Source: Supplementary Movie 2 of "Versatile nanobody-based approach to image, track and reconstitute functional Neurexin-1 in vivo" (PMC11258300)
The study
The authors use the ALFA system, a 14-amino-acid tag and a nanobody that binds it, to study where the synaptic adhesion protein Neurexin-1 (Nrx-1) is and what it does in Drosophila larvae. A cytosolic nanobody fused to the red fluorescent protein mScarlet (Nb-mScarlet) is made inside neurons to report ALFA-tagged protein.

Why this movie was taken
It is the untagged control for a matching movie with ALFA-tagged Nrx-1. Nrx-1-Gal4 drives Nb-mScarlet together with Nrx-1 that carries no ALFA tag, so the nanobody has no tag to bind. A nerve bundle in a dissected third-instar larva is filmed live; such bundles hold motor axons running away from the ventral nerve cord and sensory axons running towards it. Grey signal is mScarlet. Single panel, two-photon, single-plane time series, one frame every 5 s for about 10 min; printed clock 0 to 595 s. The scale bar reads "10 unit" (probably µm, not confirmed). Which end faces the nerve cord is not marked.

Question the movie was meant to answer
How is Nb-mScarlet distributed along the axons when Nrx-1 is untagged, and does that change over time?

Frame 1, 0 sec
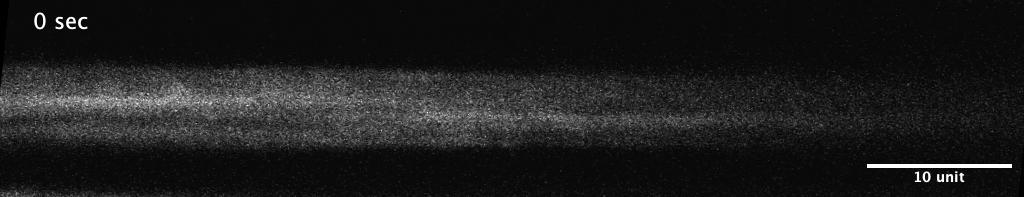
A larval nerve is a cable of motor and sensory axons wrapped by glia. Each axon depends on its distant cell body for most of its proteins. Membrane proteins such as Nrx-1 are known to leave the soma in vesicles, which kinesin and dynein haul along microtubules, whereas small soluble proteins mostly spread by diffusion and slow transport. Nb-mScarlet is soluble. With an ALFA tag exposed to the cytosol, it should ride on Nrx-1 and mark its carriers; here Nrx-1 has no tag, so the movie tests how the nanobody behaves alone. Nrx-1 carriers may well be moving in these axons, but this reporter cannot show them.

At the start, Nb-mScarlet fills the axons as a diffuse cytosolic pool, running in continuous lengthwise bands with no convincing puncta above the fine grain, which is detector noise. One strand near the middle of the nerve is brighter, probably an axon or group of axons with more reporter, greater calibre or better focus. The dimmer lanes beside it may be weakly expressing axons or glia. The signal fades toward one end, more likely because the nerve leaves the focal plane than because the axons hold less protein. One frame cannot show whether anything moves.

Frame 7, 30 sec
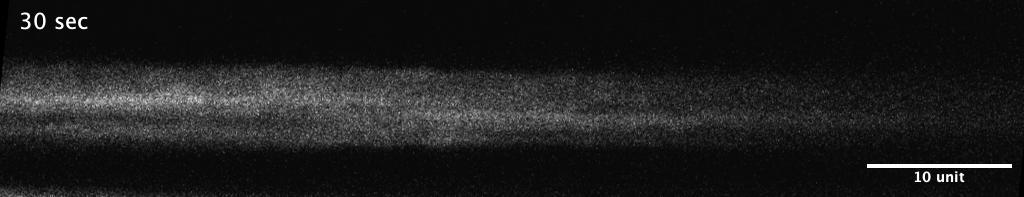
The axons hold their Nb-mScarlet in a steady, diffuse pool: over these 30 s the same lengthwise bands persist and no spot can be followed along the nerve. Occasional bright grains last a single frame, as noise would. Fast axonal carriers typically move at about 1 µm/s, so one would jump roughly 5 µm between frames and be hard to track, but a well-loaded carrier should still stand out as a compact spot in individual frames. None convincingly does.

A stable pattern need not mean still molecules. A soluble protein this small probably diffuses many micrometres along an axon within 30 s, but evenly mixed exchange leaves no visible trace. The bright and dim lanes do not blend, as expected if each axon's membrane confines its own reporter. A slightly brighter patch partway along one edge of the nerve stays in place, more likely a thicker or better-focused stretch of axon than moving cargo.

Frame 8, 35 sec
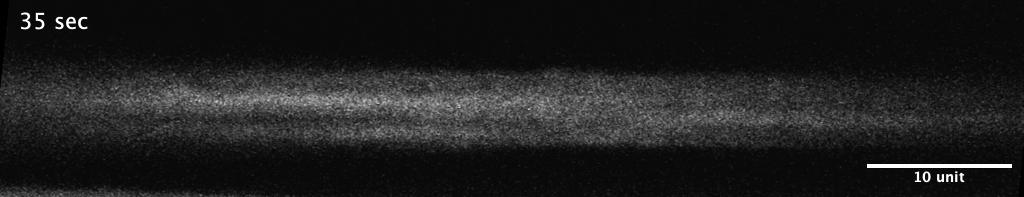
The nerve has tilted relative to the focal plane, while Nb-mScarlet within its axons stays diffuse. In 5 s one end of the bundle loses about 40% of its signal across nearly all lanes, the opposite end gains about 80% or more, and the brightest stretch of the central strand now lies farther along. Fine landmarks, such as a soft patch beside that strand, keep their place along the nerve, so neither the axons nor their contents have slid lengthwise. Diffusion would smooth a soluble pool rather than clear many axons together, and motor-driven transport would not be expected to carry their whole cytosol one way in step. A neighbouring structure beside the nerve also shows more of its length, which fits movement of the whole preparation.

A body-wall muscle contraction probably tilted the nerve through the single plane, although a step in stage or focus could do the same. The change supports the earlier reading that the end-to-end fading reflects focus. The newly revealed stretches still show smooth lengthwise bands without convincing puncta, so untagged axons give no sign of reporter gathering on carriers.

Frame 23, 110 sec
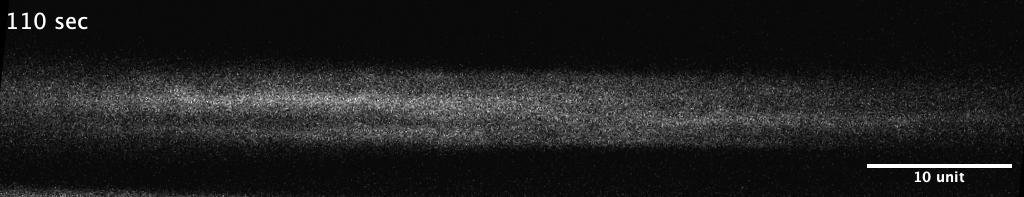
The axons keep Nb-mScarlet dispersed in their cytosol for these 75 s: the same lengthwise strands persist. If the bar is in µm, a carrier moving steadily at about 1 µm/s could cross nearly the whole visible nerve in this time, and a paused one should stay as a compact spot. Neither is convincingly seen, which fits a nanobody with no tag to hold it on membrane cargo. Faint or out-of-plane carriers could still escape detection.

A soft brightening beside the central strand, near one end, recurs in place. It is too broad and fixed to suggest a travelling vesicle and is probably a local axonal swelling or overlapping axons.

The nerve stays close to the tilt it took at 35 s, with only a slight return: the end that dimmed regains a little signal and the opposite end loses a little. A brief muscle twitch that fully relaxed is therefore unlikely. The preparation may instead have settled into a new position, perhaps after a contraction or a step of stage or focus, and now be creeping back.

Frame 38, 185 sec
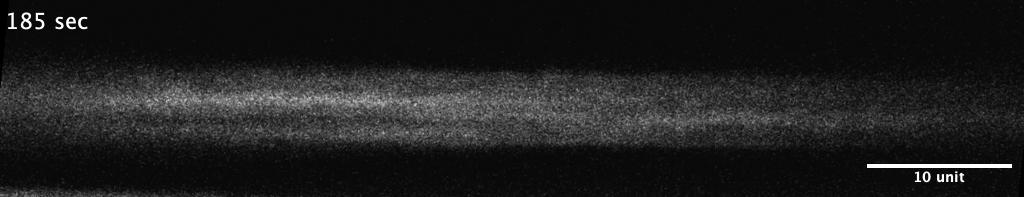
The axons still hold Nb-mScarlet as a diffuse cytosolic pool over these 75 s. The same lengthwise strands persist, and the softly brighter patch beside the central strand stays put, as expected for a fixed feature such as a swelling or axon overlap rather than travelling cargo. The two ends of the nerve change in opposite senses: the end that dimmed at 35 s regains about 7% of its signal, and the other end loses about 5–8%. That slowly undoes the jump at 35 s across many axons together, so the nerve is probably tilting back through focus, and the loss does not show that axons are losing reporter.

One sharp spot appears at 170 s in a dim lane near one end, but it is absent at 160 and 185 s. A fast carrier could have left the view or focal plane by then, but this spot is about as fine as the noise grain, whereas the optics should blur a vesicle more broadly. It is more likely a detector event, and a single sighting gives no evidence of transport. Untagged Nrx-1 may still be moving unseen.

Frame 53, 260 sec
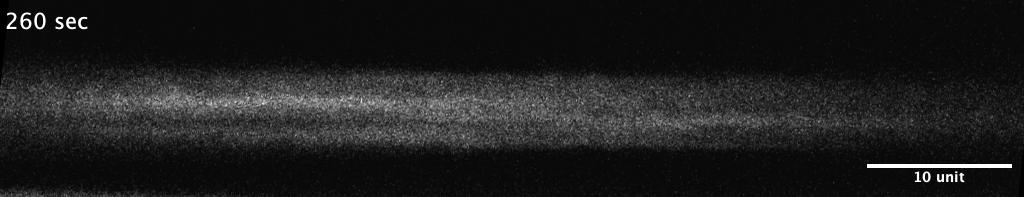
The axons still keep Nb-mScarlet spread through their cytosol, with no clear redistribution over these 75 s. The strands hold their places, their graininess changes no more than it does between neighbouring frames, and no compact spot persists or advances along the nerve.

The lasting unevenness along the strands is informative. If the reporter diffuses at about 10 µm²/s, a plausible guess for a small soluble protein in axoplasm, it would spread several tens of micrometres in this time and even out a local excess. The central strand's brighter stretch and the soft patch beside it nevertheless persist, so they more likely reflect axon calibre, overlap or focus than a passing pulse of protein. Reporter held on a fixed structure could look similar, but nothing here points to that.

The neighbouring structure shows slightly less of its length, probably from slow drift of the preparation rather than a change within the axons.

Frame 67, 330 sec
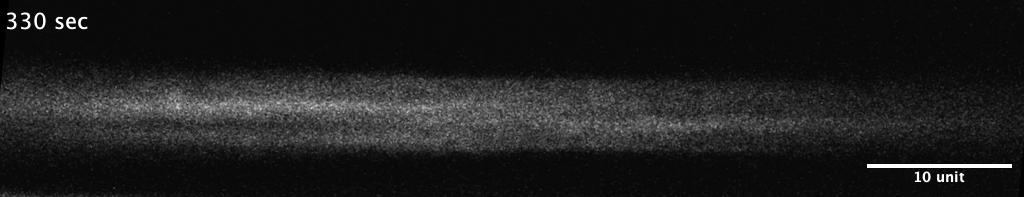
The axons still hold Nb-mScarlet as a smooth cytosolic pool, and the consistent changes over these 70 s belong to the nerve as a whole. Its strands and margins shift sideways together by about 0.15 µm (if the bar is in µm), and the neighbouring structure almost leaves view on the side the nerve moves toward. The end that dimmed at 35 s also gains a few percent more signal while the opposite end loses a few percent. Both fit slow drift and tilt of the preparation, not rearrangement of axons or their contents.

Within the strands, no compact spot persists or advances; a fine bright grain in the central strand at 295 s has no convincing successor. Slow transport is harder to exclude. In other neurons, the faster slow component of cytosolic proteins travels about 1–10 mm a day (PMC4893161), or roughly 0.01–0.1 µm/s. That would carry the reporter only about 1–8 µm here, and an evenly filled axon would look unchanged. The movie therefore argues against visible reporter-loaded carriers, not against all movement of the nanobody.

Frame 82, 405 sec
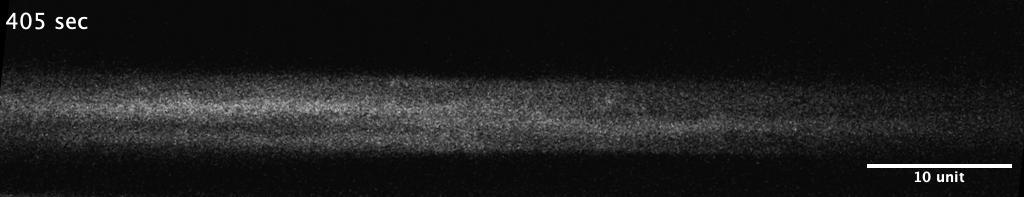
The axons keep Nb-mScarlet as a dispersed cytosolic pool over these 75 s, so without an ALFA tag the nanobody still behaves as a free protein. The nerve goes on tilting back: the end that dimmed at 35 s gains about 8% and the opposite end loses about 8–9%, across many lanes together, while strands and margins drift sideways by about 0.2 µm (if the bar is in µm). The strands stay separate and keep their order, so this is movement through focus rather than redistribution. The slightly streakier grain at 380 and 390 s crosses the whole nerve and is gone by 405 s, so it is more likely scan noise than cytoskeletal filaments.

A faint, soft brightening in a dim lane beyond the middle of the nerve, clearest at 340 and 405 s, is a fixed feature. Averaged over the interval it stands above its lane on both sides, and it has been there since the start. A cargo paused for that long is less likely than a slight swelling or axons overlapping. A sharp grain at 390 s has no successor, so there is no convincing evidence of cargo transport.

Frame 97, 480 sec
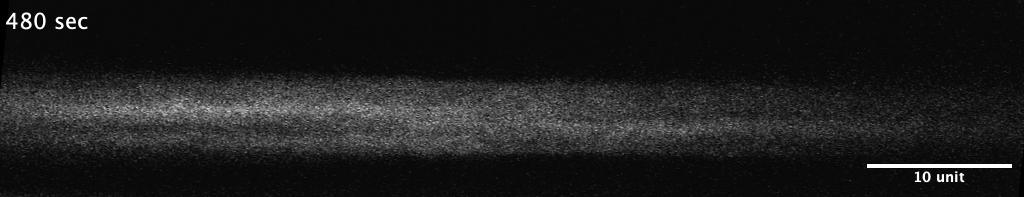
The axons still keep untagged Nb-mScarlet dispersed through their cytosol, with no clear redistribution in these 75 s. The lengthwise strands stay separate, and the nerve drifts sideways by about 0.2 µm (if the bar is in µm), with strands and margins moving together. The tilting seen up to 405 s has stopped, since the two ends now hold steady brightness.

The faint patch beyond the middle of the nerve is hard to pick out of noise in single frames but persists in the same place when frames are averaged, which supports a fixed swelling or axon overlap. Fine bright grains at 430 s between strands and at 440 s within one have no convincing successors, so neither indicates a carrier.

The axons also show no sustained dimming in this interval, and the visible nerve as a whole has lost only about 4% since 35 s. Bleaching therefore seems mild, or fresh reporter diffusing in from axon outside the imaged plane replaces what is lost; brightness alone cannot separate these. It does make it less likely that fading is hiding reporter-loaded carriers.

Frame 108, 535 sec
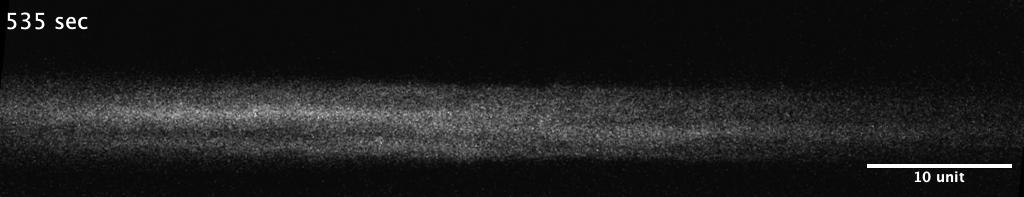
The axons still hold untagged Nb-mScarlet as a dispersed cytosolic pool, with no clear redistribution over these 55 s. The nerve alone moves: strands and margins drift sideways together by about 0.1 µm (if the bar is in µm) beneath some frame-to-frame jitter, which fits slow drift of the preparation. A sharp grain in the central strand at 515 s is as fine as the noise and has no convincing successor at 525 s, so it is no evidence of a carrier.

The strands also remain smooth after nearly 9 minutes. In other preparations, injured or energy-starved axons often swell into beads, which a soluble filler would reveal; none develops here, so gross axonal damage is unlikely. That does not prove that transport is working, because this reporter labels no cargo. The pool also sets a limit: a carrier binding only a few nanobodies could be lost against the cytosolic signal.

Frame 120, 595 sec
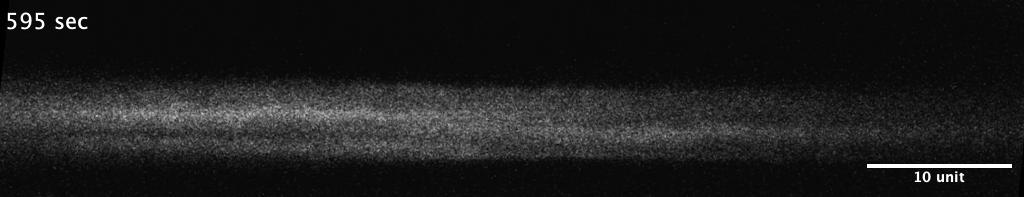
Most of the untagged Nb-mScarlet still fills the axons as a dispersed pool, with strands unchanged to the end, but one axon now carries a moving organelle. In the dim lane beside the central strand, a compact spot about 0.5 µm wide (if the bar is in µm) enters view at 540 s at the end of the nerve that dimmed at 35 s. It advances in every frame to 570 s, always toward the other end. It covers about 18 µm in 30 s, roughly 0.6 µm/s with steps of 0.3–0.8 µm/s, within the range of microtubule motors and far too fast for the net drift of slow transport. It is lost at 575 s, probably by leaving the focal plane. So orderly a run is very unlikely to be noise.

It need not contain Nrx-1, which carries no tag here. It could be an autofluorescent organelle or a lysosome: lysosomes are known to move in larval motor axons (PMC12772503), and mScarlet resists acid and lysosomal proteases (PMC10085801). Which motor drives it is unknown, because the end facing the cell bodies is not marked. Axonal transport is therefore working in at least one axon, even though the bulk reporter does not ride on it.

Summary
Axons in this larval nerve depend on distant cell bodies for their proteins. Membrane proteins such as Nrx-1 are known to travel on motor-driven vesicles, while small soluble proteins spread by diffusion and slow transport. Nb-mScarlet is soluble and, with no ALFA tag to bind, should not be held on Nrx-1 carriers.

From 0 to 595 s it fills the axons as smooth lengthwise strands of unequal brightness, which stay separate, as expected if each axon's membrane confines its own pool. Fine grains lasting one frame are probably detector noise. At 35 s one end of the nerve dims and the other brightens across most lanes together, while fixed landmarks keep their place along the nerve, so the nerve tilted through focus and the axons did not move their contents. The tilt partly reverses until about 405 s, and the nerve drifts sideways by about 0.9 µm (if the bar is in µm), mostly after 225 s. No beading develops, and the visible nerve loses only about 4% of its signal after 35 s. One compact spot runs along a lane from 540 to 570 s at about 0.6 µm/s, as motor-driven cargo would.

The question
With untagged Nrx-1, Nb-mScarlet is distributed diffusely along the axons, and its distribution within them does not visibly change over 10 min. The frames at 110, 260, 480 and 595 s show the same strands without persistent compact puncta; the brightness changes at 35 s and their slow partial return are best explained by nerve movement through focus.

The one moving spot is the exception: it is clear, but brief and alone, since no other run in the movie stands out from noise. In the matching movie with tagged Nrx-1, taken at the same 5 s interval, some puncta can be followed for minutes, so such carriers would have been seen here. The movie supports the control, but it cannot show whether untagged Nrx-1 moves, noise and a single plane could hide faint carriers, and one nerve cannot show how typical this is.

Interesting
1. A compact spot advances about 18 µm (if the bar is in µm) in one direction at 540–570 s. That it moves is clear; what it is, is not. An autofluorescent organelle or a lysosome holding mScarlet is plausible: lysosomes are known to move in larval motor axons (PMC12772503), and mScarlet resists lysosomal acid and proteases (PMC10085801). Driver-free larvae, a lysosomal marker and a nerve with its cord end marked would test this.

2. Strands differ steadily in brightness. Axons may differ in Nrx-1-Gal4 activity, calibre or focus, and some dim lanes may be glia. The difference is clear, its cause is not. Z-stacks with membrane, glial, motor and sensory markers, plus a second driver, would separate these.

3. Two soft patches, one beside the central strand and one in a dim lane beyond the middle of the nerve, keep their places for the whole movie, although free diffusion should even out a local excess. Local calibre or axon overlap is most likely (moderate confidence), and axon area is known to vary along larval motor axons (PMC12121464); reporter held on a fixed structure is less so. The central strand's long bright stretch shifts with the tilt at 35 s, so it owes much to focus. Photobleaching a short segment would measure mobility, and an inert cytosolic fluorophore imaged alongside should match the patches if they reflect axon volume.

